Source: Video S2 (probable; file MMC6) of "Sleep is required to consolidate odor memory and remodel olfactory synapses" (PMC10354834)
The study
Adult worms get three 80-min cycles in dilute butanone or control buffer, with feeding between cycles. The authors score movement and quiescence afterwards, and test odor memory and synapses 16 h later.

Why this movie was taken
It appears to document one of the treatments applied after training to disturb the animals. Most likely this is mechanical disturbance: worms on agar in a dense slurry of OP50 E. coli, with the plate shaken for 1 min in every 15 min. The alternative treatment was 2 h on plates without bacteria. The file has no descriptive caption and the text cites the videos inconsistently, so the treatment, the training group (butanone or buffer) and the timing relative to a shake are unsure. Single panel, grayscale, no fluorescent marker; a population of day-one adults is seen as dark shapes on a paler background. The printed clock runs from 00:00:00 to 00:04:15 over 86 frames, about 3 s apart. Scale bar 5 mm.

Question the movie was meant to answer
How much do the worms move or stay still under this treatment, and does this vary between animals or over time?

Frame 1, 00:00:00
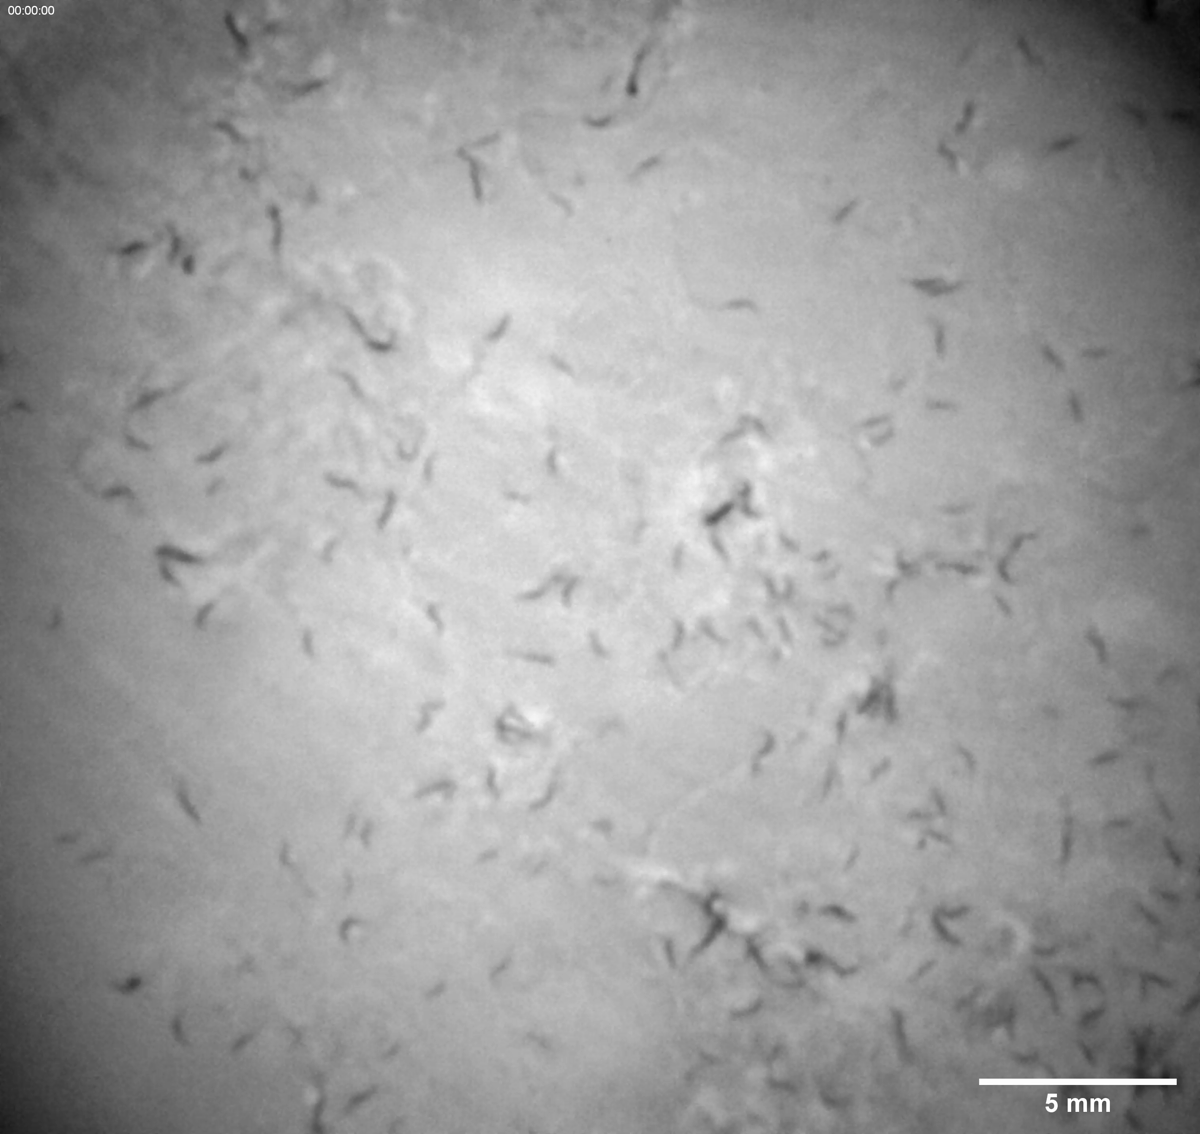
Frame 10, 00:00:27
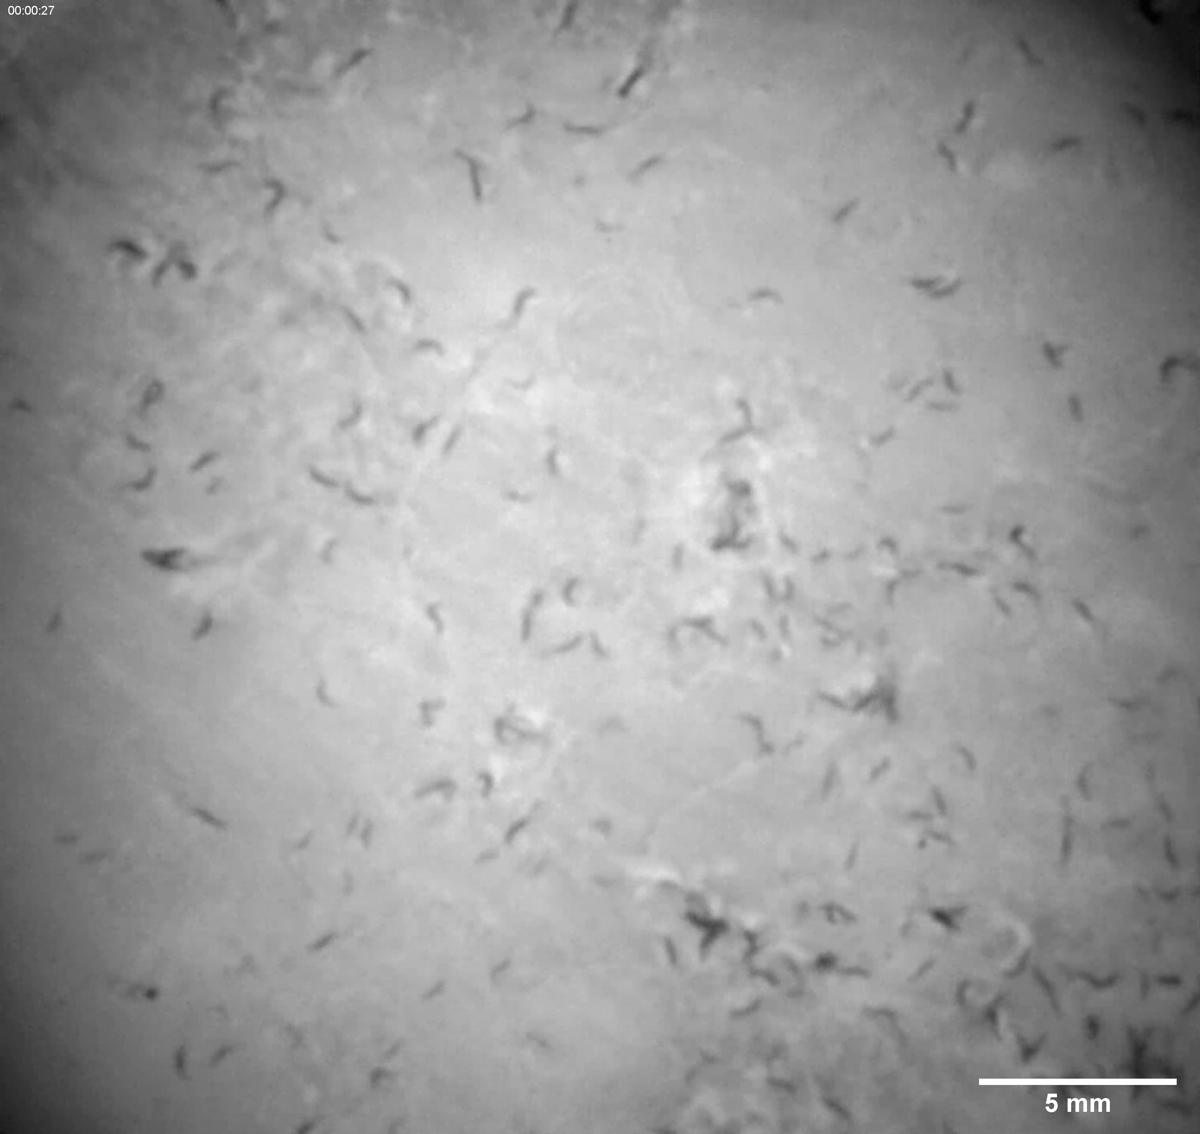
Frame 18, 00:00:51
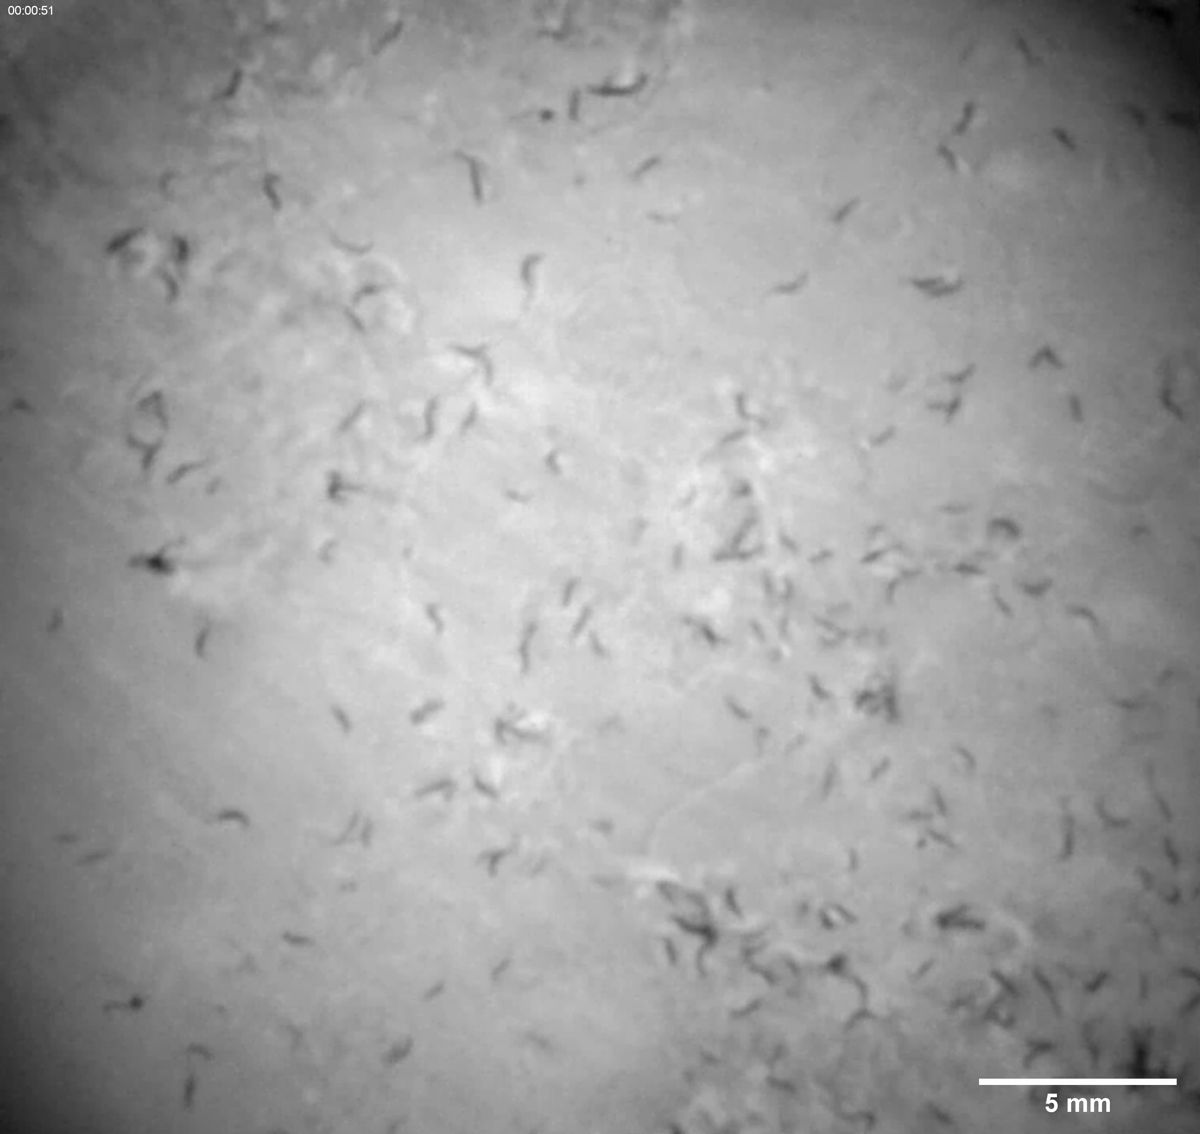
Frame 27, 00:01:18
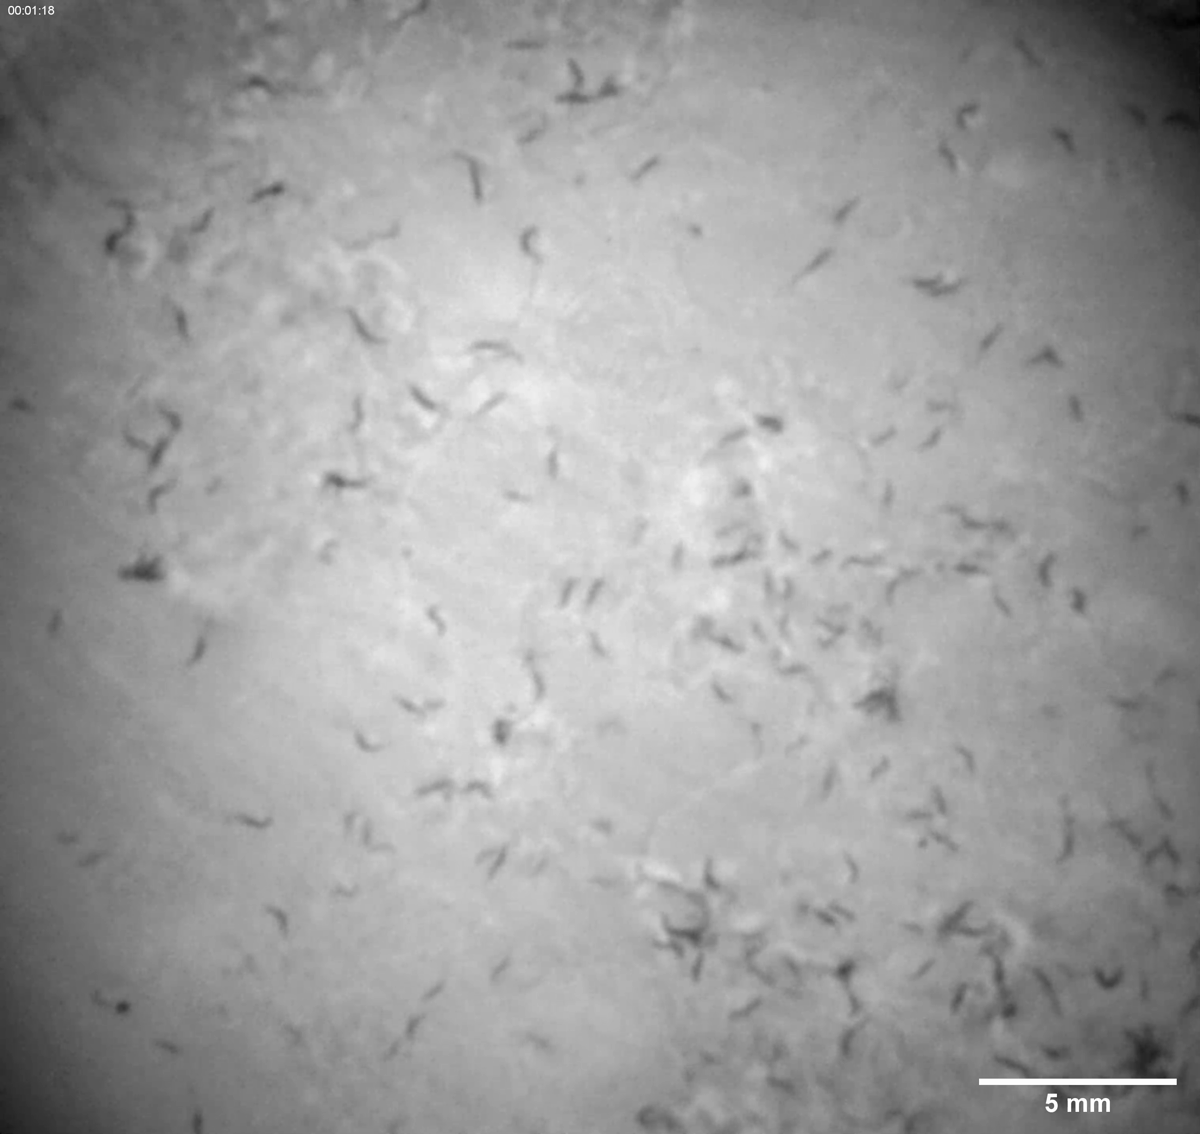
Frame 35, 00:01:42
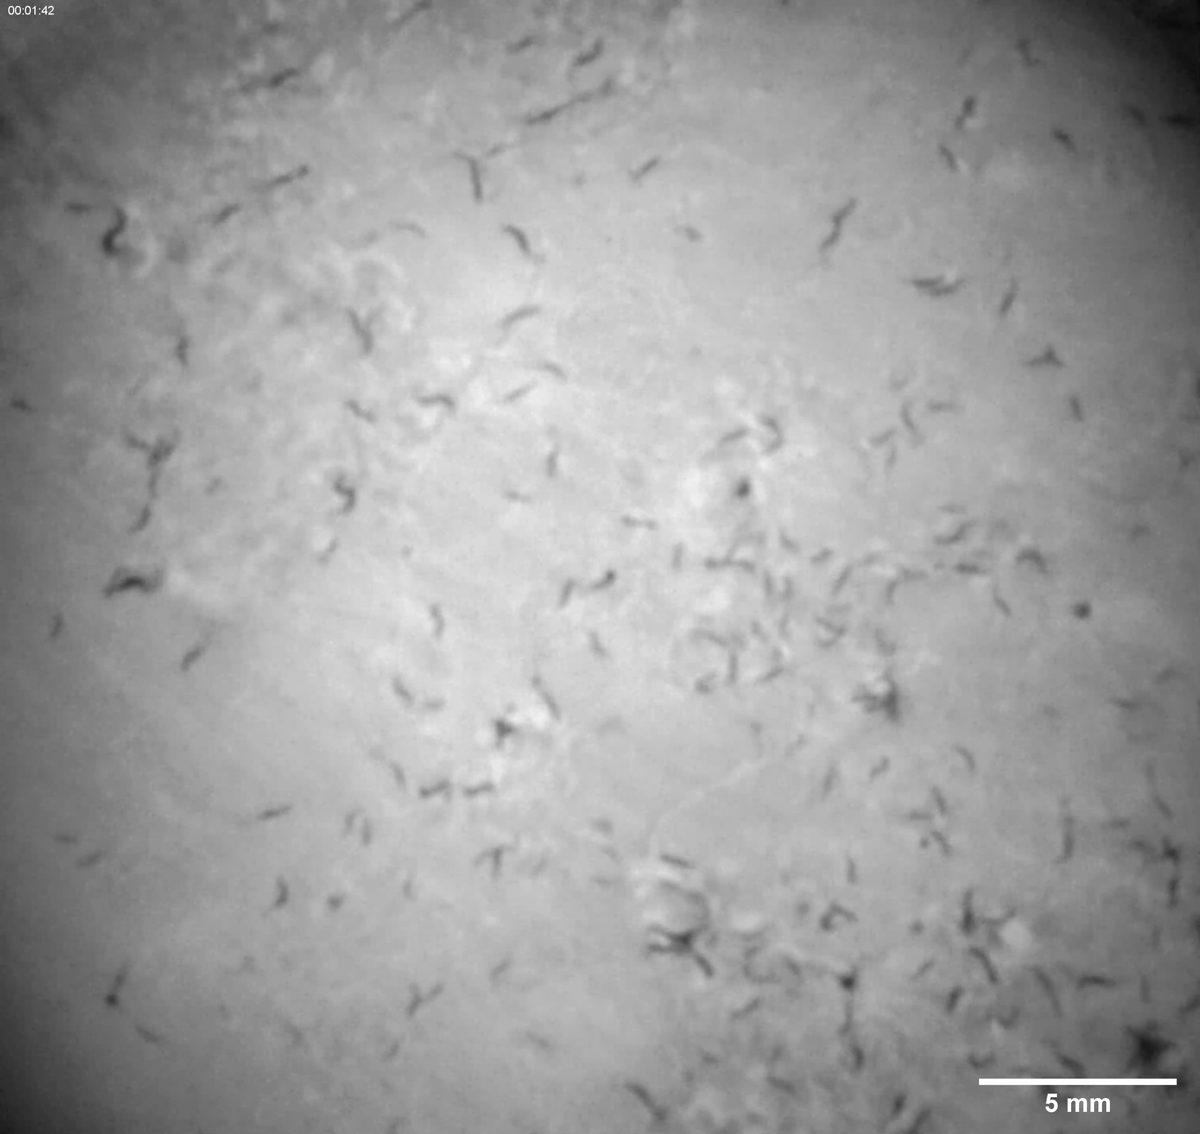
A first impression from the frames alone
Some worm knots creep across the plate as units and have pale ground beside or behind them. Frames show: the dark centre of the left-edge knot shifts outward by about 2 mm over the movie, roughly 0.01 mm/s. The lower knot's dark core shifts about 2 mm away from its starting place, and the upper-left knot shifts about 1-1.5 mm. Still worms elsewhere keep their places, so this is not plate or camera drift. Pale ground is seen where the left knot had been, and a pale domed patch sits beside the lower knot. The notes treat knots as fixed sites that open and refold. Inference: members pushing in different directions may give a net slow drift, or the group may be carried by a draining film. The pale ground may be slurry that was thinned, eaten or pushed aside. Other work describes aggregating C. elegans strains sweeping over food as moving groups. A similar drift here in supposedly non-social worms would be notable, but member turnover could mimic it.

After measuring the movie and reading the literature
Some small worm clumps creep through bacterial slurry
In one movie, four of nine dark clumps of worms shifted 1.7-3 mm in about four minutes while the slurry around the tracked ones stayed put, but worms joined and left them, and the ground they crossed did not turn paler overall.

Do knots of worms creep across this plate as units and leave pale ground? Partly, in one movie only.

Two of the three named knots moved: the left one 3.03 mm, the lower one 2.15 mm, in 255 s. The upper-left one moved 0.74 mm and is probably one or two worms. In a census of nine dense dark spots, four moved more than 1.5 mm and five did not; three of those five lost most of their dark mass. Creep is thus something some clumps do, not a property of clumps.

It is not drift or flow for the tracked groups. Corner regions moved 0.5 px or less, two nearby still worms 0.13 mm, and the slurry texture around four paths stayed in place, with a control shift recovered. Headings differed.

"As units" needs a limit. In the left knot two or three worms look to remain in contact while one joins and another leaves. The lower knot takes in a previously still neighbour and its core shifts toward it, with dark mass up by about a third. Turnover explains part of that shift. Identity was judged by eye at 3-s frames.

Pale ground is mixed. The left pale patch and the rim of the lower dome were there at the start; other bright spots, beside the upper-left worm and right of the lower knot, are new. Comparing the same ground before and after passage, the left path changed by -1.15% on average (3 of 9 points paler), the lower-right by -1.26% (1 of 3), against -0.27% for 28 moving single worms; the lower path was untestable. So there is no general paling, as grazing would predict. Local scatter was about twice that of single-worm paths, which fits a surface reshaped into dents and mounds, though thickness was not measured.

The explanation I favour is worms held together by the wet film, pulling each other along while members come and go. Binding by surface tension is inferred: Sugi and colleagues report it for colliding N2 worms, but nothing here separates it from one worm dragging others. Larger motile N2 swarms on bacteria are known, and Ding saw no N2 swarming at small numbers. This is no evidence of hidden social behaviour.

In the source paper the passages, Figures 3, 6, S3 and S4 and supplement examined do not report grouping, and the other two movies isolate worms in wells. Which treatment is shown is uncertain. What is left is a small methodological note: interest is low.

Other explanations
1. Fixed sites that only exchange members. Against: left centre moves 3.03 mm in steps under 0.3 mm with worms in contact. For: recruitment adds to the lower knot's shift. As the whole story 0.12; as a contributor in the lower knot 0.7.
2. Draining film or bulk flow. Against: static texture, still worms, differing headings. 0.04.
3. Food-driven swarming with depletion behind. Against: crossed ground not paler on average, left pale patch predates movement, published swarming takes hours. For: some new pale spots beside knots. 0.06.
4. One mobile worm dragging others, or worms merely touching while moving the same way, without surface-tension binding. Not separable here. 0.25, overlapping with the best explanation.
5. Camera drift. Excluded. Tracker jumping between clumps: steps are small in the left and lower knots; not excluded for the fourth mover at (945,921).
6. Pathogen-caused worm-stars: search result only; members separate freely. <0.02.

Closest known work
Nearest, opened by keyword: PMC6379388 (Sugi 2019). Same: N2 worms attach on collision by water surface tension; small running aggregates can split off. Differs: dog-food-agar culture, plate lid, huge densities, no OP50 slurry. Left as new: only that a few clumps of about 2-5 worms do something similar in a bacterial slurry, with turnover.
PMC7202895 (Demir 2020), opened by keyword: N2 aggregates merge into motile swarms on bacteria; thousands of worms, oxygen-driven.
PMC6522220 (Ding 2019), opened by keyword: npr-1 clusters move over food for hours; N2 formed only transient clusters.
PMC13252393 (2026 preprint), opened by keyword: N2 networks and travelling consumption waves, larger scale.
PMC12665682 (review), opened by keyword: lists surface tension among aggregate forces.
Gart, Vella and Jung 2011: seen only as a citation in Sugi, not read. PMC3898767 (worm-stars): search result only.

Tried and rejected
Measurements against my reading: 5 of 9 census spots did not creep and 3 of them lost mass; new bright patches of +14 to +16% do appear beside two knots, and discs at 0.4-1.3 mm around three groups include paler zones (about +2%), so "no paling at all" would be wrong; the before/after test failed for the lower knot and had 3 points for the lower-right group.
Tried: regional registration; the mid-field gave up to 1.9 px vertical shift, not shared by the corner regions. First texture-flow script failed on a library argument, replaced with an imposed-shift control. My first statement that swept corridors were darker or unchanged used early/late medians that mix in ground the knots still occupied; replaced by same-spot before/after. Speed by blob size is confounded by still or out-of-focus worms and lost tracks; no claim made.

